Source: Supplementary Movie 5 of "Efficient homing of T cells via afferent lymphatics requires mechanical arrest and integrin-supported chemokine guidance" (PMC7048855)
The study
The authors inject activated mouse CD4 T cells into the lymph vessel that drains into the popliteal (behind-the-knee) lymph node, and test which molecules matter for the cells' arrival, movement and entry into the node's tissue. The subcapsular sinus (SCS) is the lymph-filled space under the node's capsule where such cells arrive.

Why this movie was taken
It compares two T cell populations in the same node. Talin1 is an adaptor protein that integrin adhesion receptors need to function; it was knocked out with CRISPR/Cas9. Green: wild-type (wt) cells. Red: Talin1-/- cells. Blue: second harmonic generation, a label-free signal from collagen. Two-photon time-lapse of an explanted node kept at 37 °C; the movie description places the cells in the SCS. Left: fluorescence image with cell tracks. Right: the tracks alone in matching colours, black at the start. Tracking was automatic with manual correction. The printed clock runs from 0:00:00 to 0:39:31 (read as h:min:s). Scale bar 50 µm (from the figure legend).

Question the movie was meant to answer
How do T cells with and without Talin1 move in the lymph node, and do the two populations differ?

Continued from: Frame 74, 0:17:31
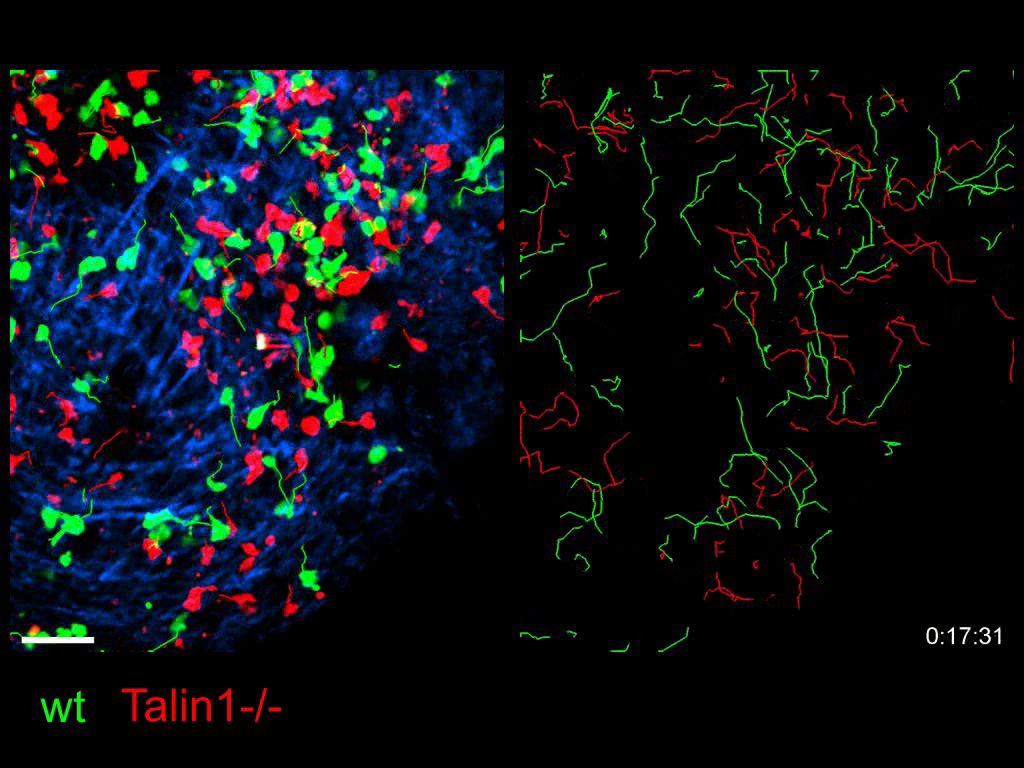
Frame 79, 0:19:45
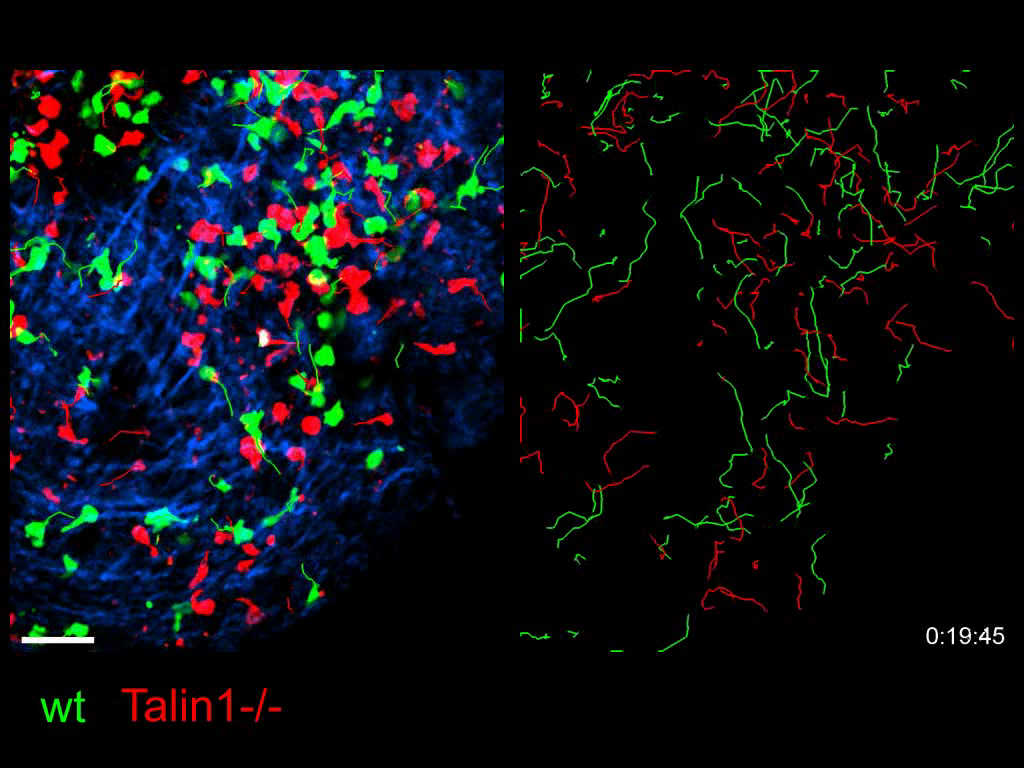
Talin1-/- cells still keep pace as elongated, directional crawlers, while the longest wild-type run loses speed. That wild-type cell covers only about 10-15 µm, half its recent pace, as it meets a second wild-type cell coming the other way; a knockout cell advances into the same group. Contact or crowding may have slowed the runner, although a spontaneous pause is equally possible, so its run says less about a wild-type advantage in persistence.

Toward the node's outer side, two stretched knockout cells each travel about 15 µm, one outward and one inward, so they are unlikely to be carried by a common flow. Near the dense cluster, a wild-type cell covers about 20 µm at 9-10 µm/min. Another passes over or beside a knockout cell, the doubly labelled patch probably marking overlap in depth, and joins a wild-type neighbour. Elsewhere a wild-type clump and column split into separate cells. Grouping remains reversible, and the genotypes are still not clearly separable by eye.

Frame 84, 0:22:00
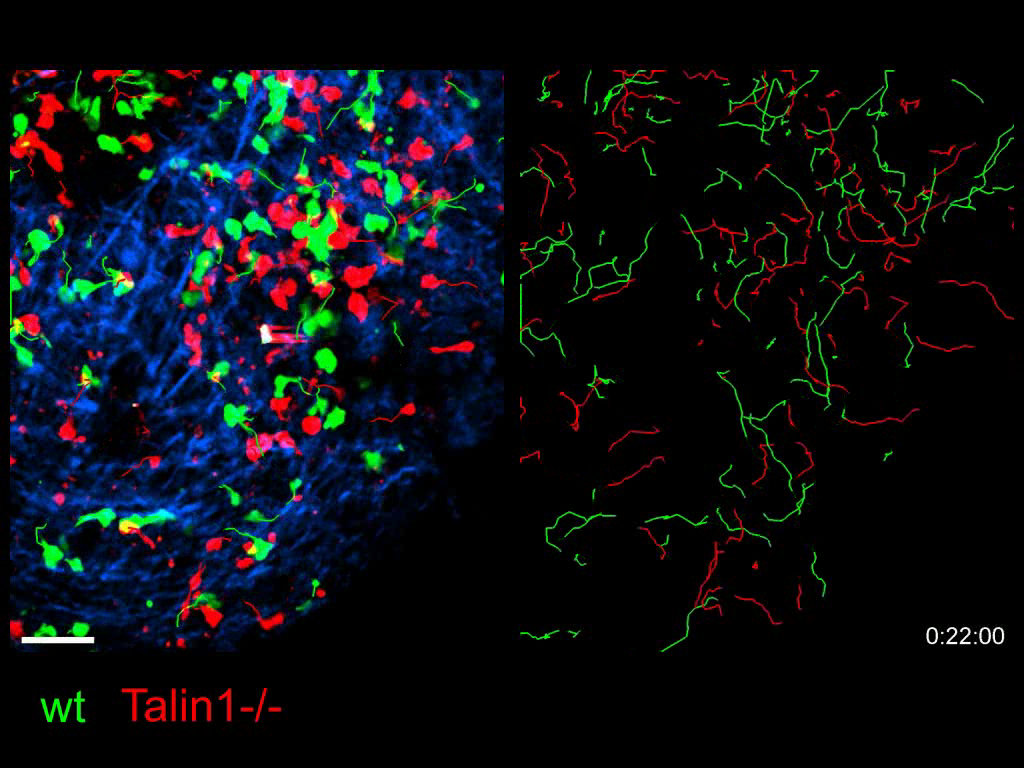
T cells of both genotypes keep resolving encounters, and Talin1-/- cells hold steady headings for longer than single bursts. Toward the node's outer side, the two stretched knockout cells that were moving in opposite directions keep doing so. The inward one covers nearly 20 µm, about 8 µm/min. The outward one advances about 12 µm, about 5 µm/min, while stretching to 34 µm long, so its front may be pulling away from a rear that lags. Their front-rear polarity has lasted several minutes without talin-integrin coupling. This further weakens the hint that long straight runs are a wild-type trait.

In the mixed group where the longest wild-type run slowed, one wild-type cell now emerges on the far side, about 20 µm on. By its track, it is the oncoming cell, so the group let it pass, while the runner stays beside the knockout cell. Contact may hold some cells and not others, or the runner may simply be pausing.

Elsewhere, a wild-type cell slides about 12 µm off two knockout cells that stay put. Near the capsule, a tapered knockout cell pushes against, or overlaps in depth with, a wild-type cell lying along collagen.

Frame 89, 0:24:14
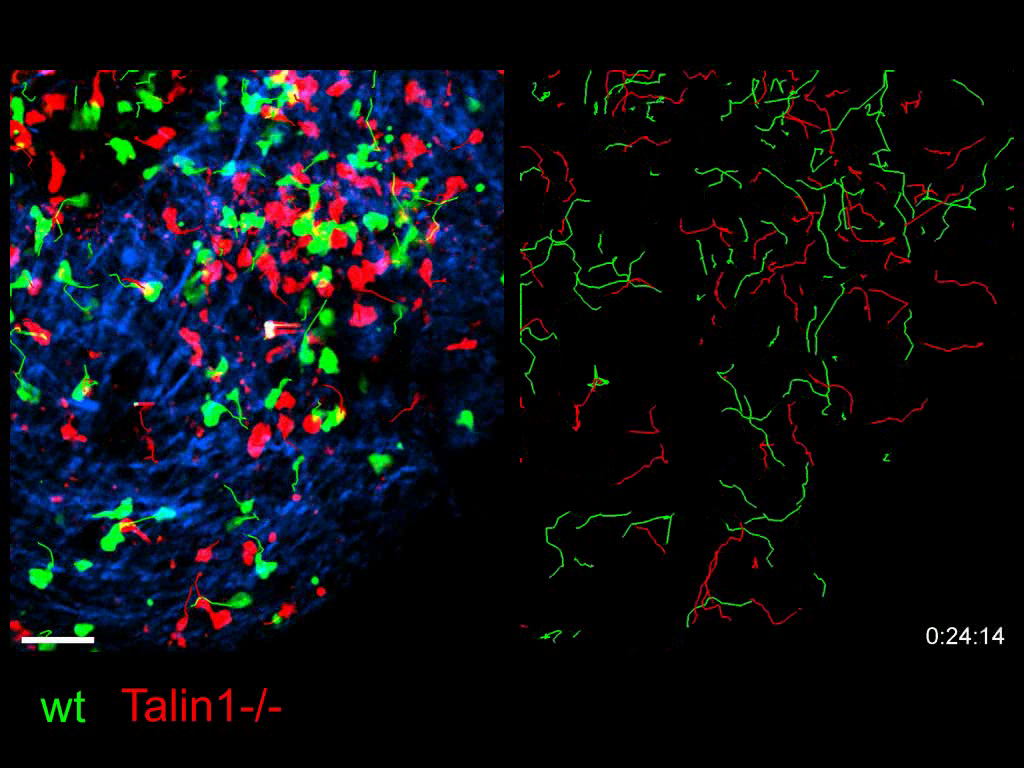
The Talin1-/- runs also end in slow phases: the two stretched knockout cells toward the node's outer side each gain only about 6-7 µm, well below their earlier pace. The outward one hardly moves its front while its rear keeps drawing in, so it shortens from about 34 to 22 µm. Rear contraction seems to outlast forward travel, probably because traction is briefly lost or the path is blocked. Like the wild-type slowdown earlier, this fits burst-like motility in both genotypes.

Close by, a third knockout cell fades from view, and a wild-type cell some 40 µm from it brightens almost in place. Cells of both types are probably moving in depth, which this projection cannot distinguish from entry into the node's tissue.

Near the capsule, the wild-type cell that a knockout cell was pressing against slides about 20 µm along the edge, roughly 10 µm/min, leaving the knockouts behind. Elsewhere a wild-type cell moves about 15 µm from a doubly labelled pair, which shifts about 20 µm the opposite way, either travelling together or overlapping in depth.

One long knockout track segment ends at a speck rather than a cell, probably a linking error.

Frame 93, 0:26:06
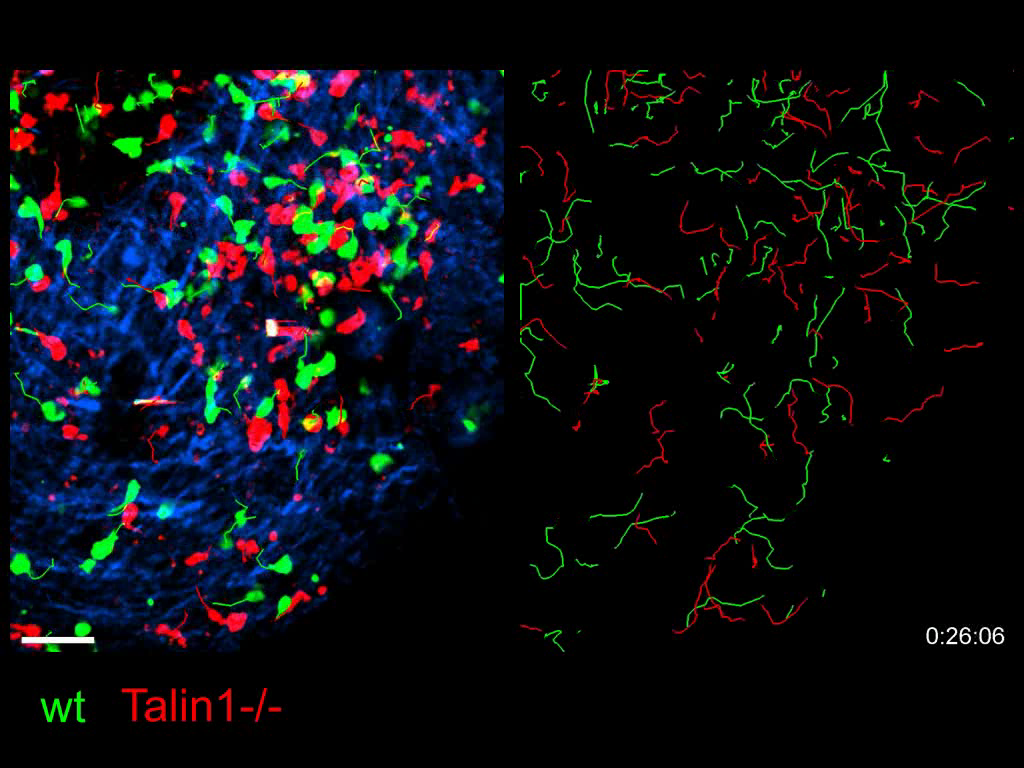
A Talin1-/- cell produces a quick run, so loss of the adaptor does not limit these cells to slow creeping. Far from the capsule edge, a previously elongated knockout cell gains about 20 µm, mostly within 45 seconds, then stops against another knockout with its rear drawn into a taper. Probably a strong actin front pulled ahead with myosin contracting the rear, until the neighbour blocked it. Meanwhile, the stretched, outward-heading knockout cell toward the node's outer side stays put and becomes compact. Its visible area also falls to about half of what it was four minutes ago, so it may have lost its polarity or be slipping out of the imaged depth.

Wild-type cells also run: one near the field's side border covers about 20 µm at 10-11 µm/min. Another dims while advancing about 17 µm, probably leaving the imaged depth.

The doubly labelled pair now resolves into a wild-type and a knockout cell side by side, with both tracks lengthening the same way. That favours travelling together, perhaps along one path, over chance overlap. Genotypes still overlap by eye.

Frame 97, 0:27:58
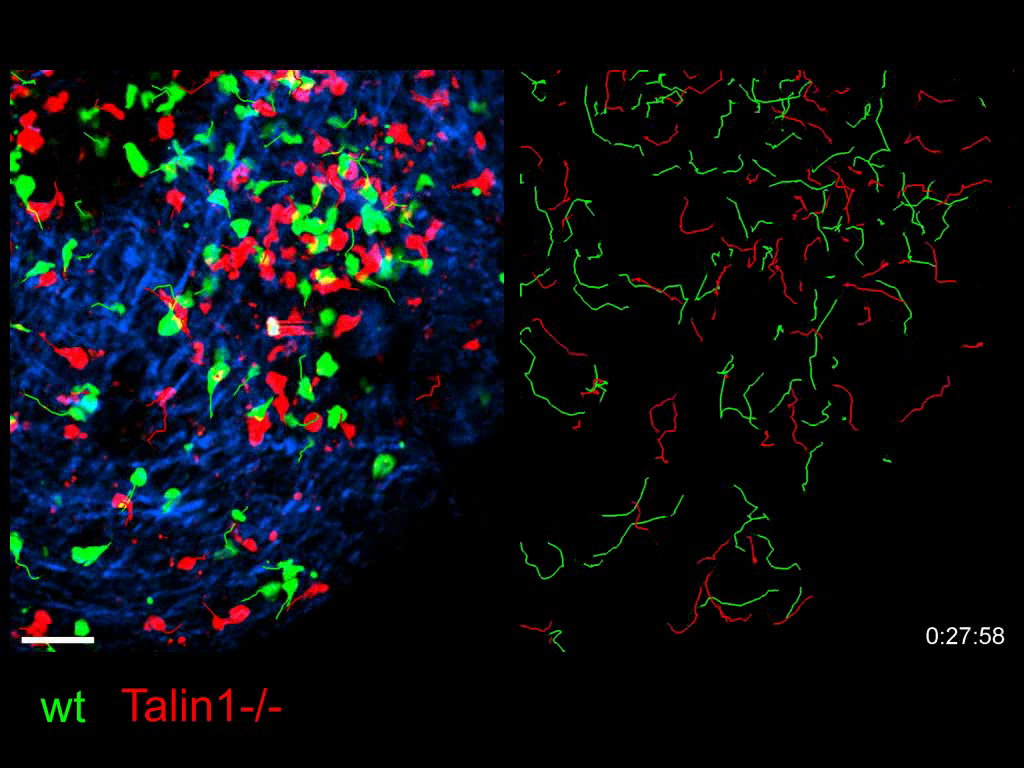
T cells of both genotypes still run and regroup at comparable speeds. Near the same side border, the wild-type runner gains another 17-20 µm, about 9-10 µm/min, and ends against another wild-type cell. A nearby Talin1-/- cell advances about 15 µm, roughly 8 µm/min, on a nearly straight heading, stretching out with a thin rear. Its rear is probably slow to release, perhaps through friction or some remaining adhesion.

The mixed pair stays together: the wild-type cell turns sharply toward the capsule and rounds up after about 20 µm, while its knockout partner stretches alongside. This favours contact or a shared path, though two projected cells cannot show which leads.

Wild-type contacts also form and break, as a compact mass near the centre resolves into two cells while several cells by the capsule gather into a touching or overlapping group. Another wild-type cell shortens into a teardrop, probably by contracting its rear. Overall, the populations still overlap by eye.

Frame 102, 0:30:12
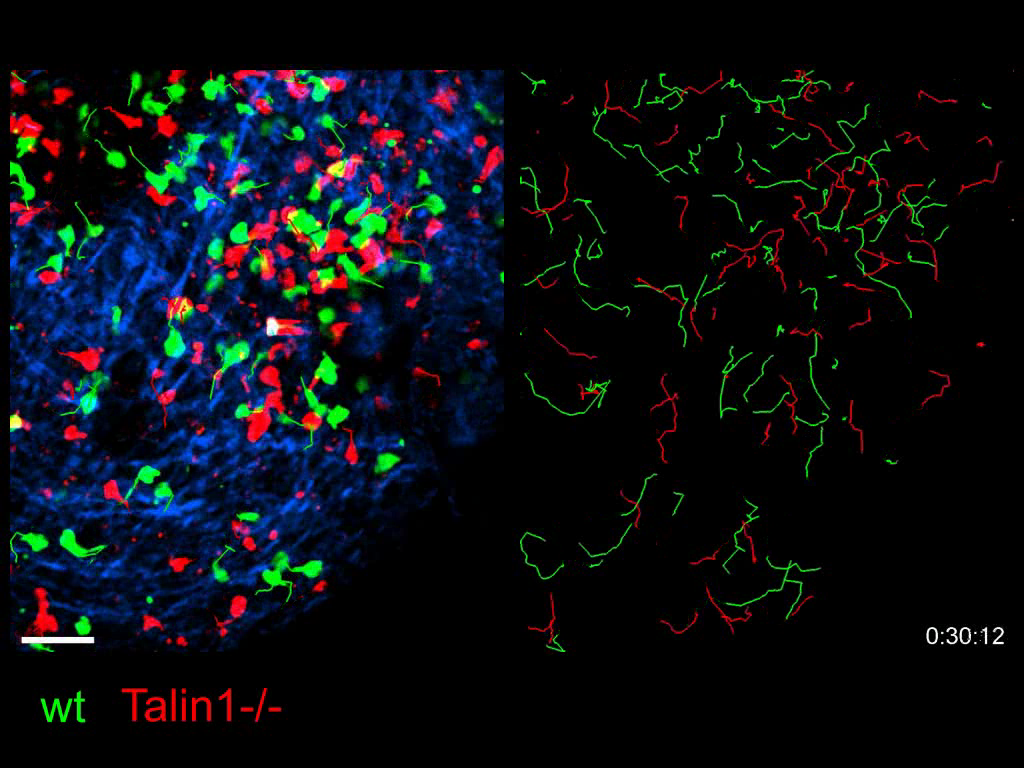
T cells of both genotypes still run and stall. In a collagen-poor gap across the node from the capsule edge, an elongated wild-type cell turns oblique and runs about 20 µm, roughly 10 µm/min, spreading out as it meets a Talin1-/- cell. On the capsule side of the dense cluster, a Talin1-/- cell heads outward about 15 µm at 7 µm/min with a narrow trailing end, so actin-driven advance and rear retraction probably continue without talin-integrin coupling.

The mixed pair comes apart: the wild-type cell slides about 10 µm away while the knockout stays and rounds up. That corrects my earlier leaning toward durable joint travel; any association was temporary. Nearby, a wild-type cell leaves behind a small knockout-labelled speck that had overlapped it, so that double signal was not one cell.

The recent straight-running knockout slows to about 4 µm/min. The wild-type runner near the side border merges with its wild-type neighbour and gains little ground, although its track then jumps to a dim wild-type cell leaving the group. Near that border's outer end, a knockout track lengthens abruptly, probably a linking error. The populations still overlap by eye.

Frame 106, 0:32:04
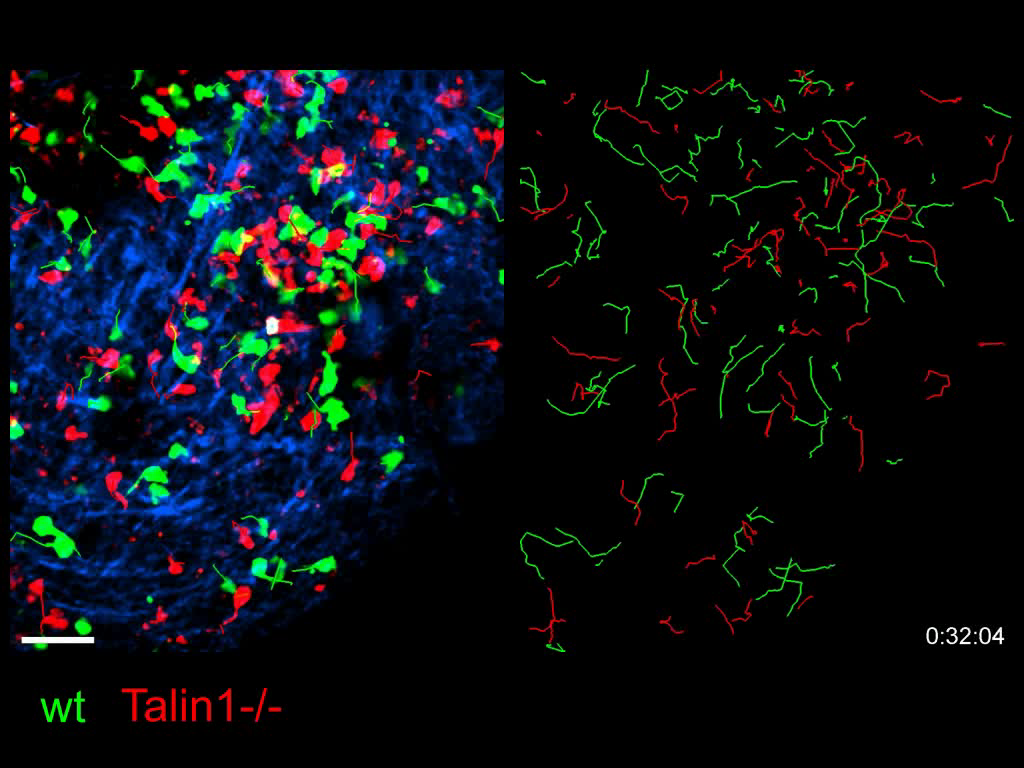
T cells of both genotypes keep restarting, turning and pausing. The straight-running Talin1-/- cell near the field's side border speeds up again, adding about 14-16 µm at 7-9 µm/min on the same heading and ending near a wild-type cell, so its slowdown was a pause and its direction outlasted it without talin-integrin coupling. A second knockout cell, toward the middle of the node, turns sideways and covers 15-20 µm, probably after building a new actin front. The outward-heading knockout goes on at 6 µm/min, its rear still drawn thin. At the opposite border of the field, a stretched knockout cell moves quickly past a rounded one and reaches the edge of view.

Beside the turning knockout, a wild-type cell advances about 15 µm and bends into a crescent, while the doubly labelled patch behind it resolves into separate wild-type and knockout cells, so that patch was overlap. The wild-type runner that met a knockout now barely advances, and two wild-type cells near the capsule come together. Contact may hold them, or they may be pausing. One knockout track near the opposite border lengthens about 13 µm within 22 seconds on a cell that had stood still, probably a linking error.

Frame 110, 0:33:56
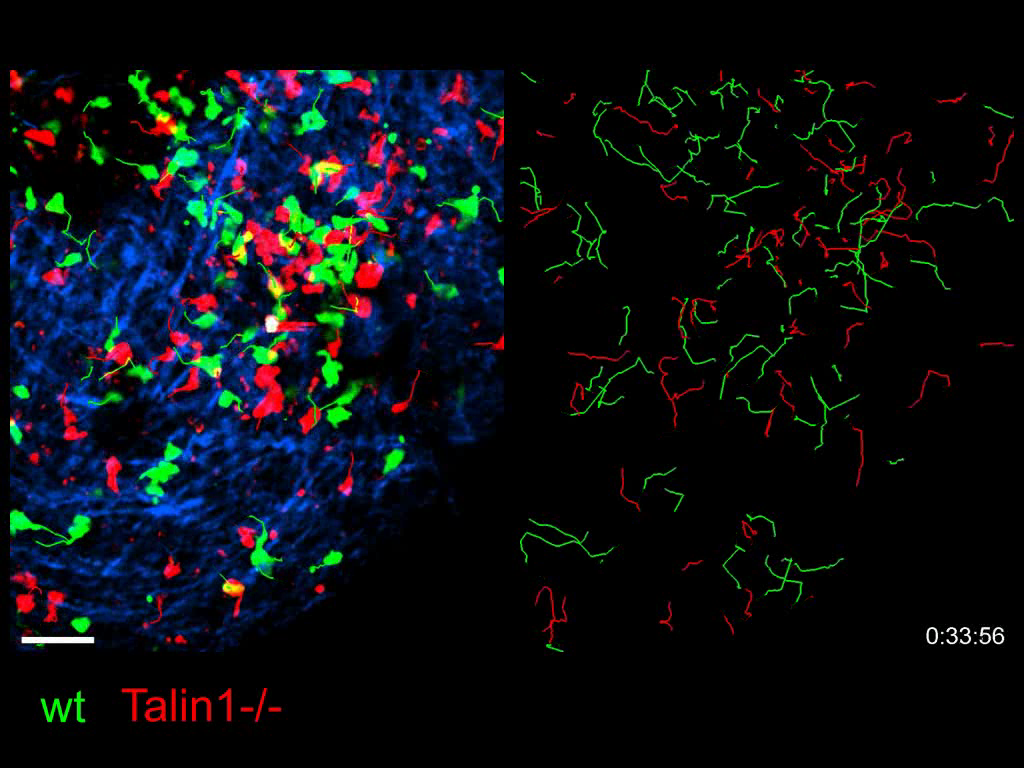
T cells of both genotypes keep breaking and making contacts, and of two continuing Talin1-/- runs one slows while the other holds its pace. Near the capsule at the field's side border, two joined wild-type cells pull apart, each moving about 15 µm in opposite directions. Any adhesion between them, perhaps LFA-1 on ICAM-1, can be released despite intact Talin1. The wild-type crescent beside the turning knockout goes on for about 17 µm, roughly 9 µm/min, and broadens, probably as its front spreads.

The straight-running knockout slows to about 4 µm/min beside its wild-type neighbour, whereas the slender outward-heading one keeps going at about 6 µm/min on an almost unchanged heading. In the cell-poor zone toward the node's outer side, a faint Talin1-/- cell becomes a bright, stretched body, its track turning sharply for 15-20 µm; it probably moved into the imaged depth too.

Nearer the capsule, a wild-type and a knockout cell come to overlap, either touching or stacked in depth. Slowing also affected wild-type runners earlier, so such pauses do not reveal a genotype difference.

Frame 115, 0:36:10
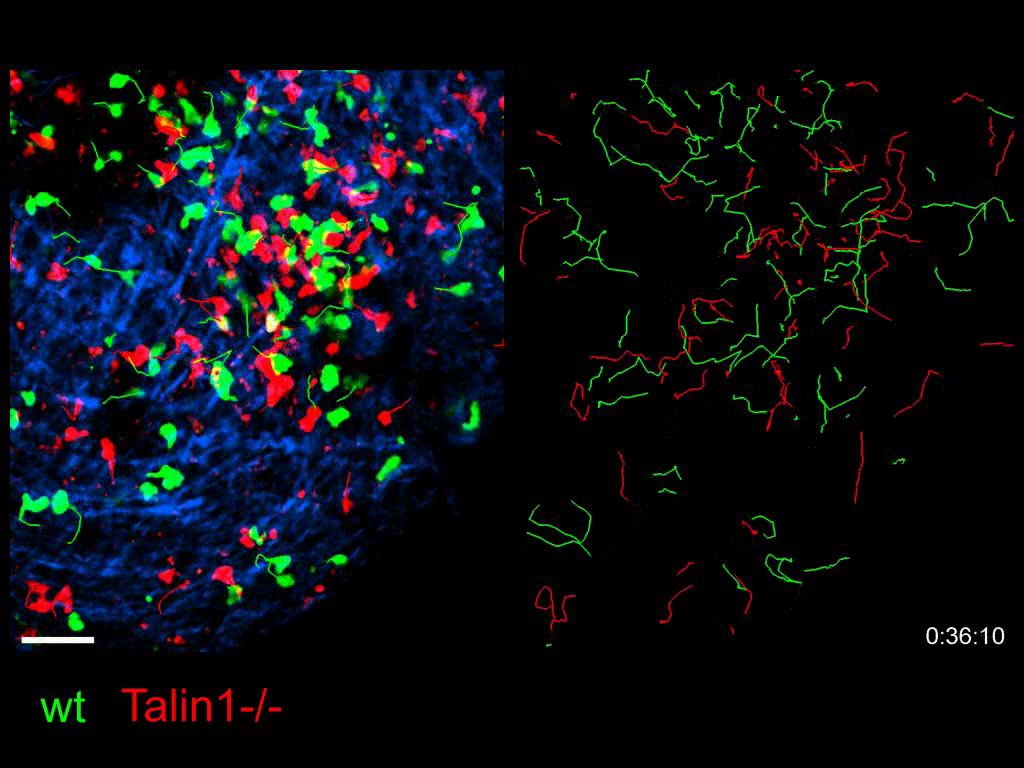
T cells of both genotypes keep turning and re-forming contacts, and both Talin1-/- runs continue. Near the capsule at the field's side border, the two wild-type cells that had separated both curve inward and come back to touch, covering roughly 15-25 µm each. So the release was temporary; a shared path or cue could bring them back as easily as attraction.

The outward-heading knockout holds its pace, gaining 12-13 µm at about 6 µm/min with its rear still tapered. The straight-running one picks up slightly and moves about 12 µm past its wild-type neighbour. Another knockout, above the collagen bundles, goes inward about 12-14 µm and draws out a thin rear, probably still contracting and releasing it without talin-integrin coupling.

Near the opposite border, a dim wild-type cell slips out from under a bright one that stays put and travels about 20 µm. A wild-type clump along the collagen loosens. One wild-type track leaps as one cell fades and another, already faintly present, brightens: probably a linking error. The genotypes remain inseparable by eye.

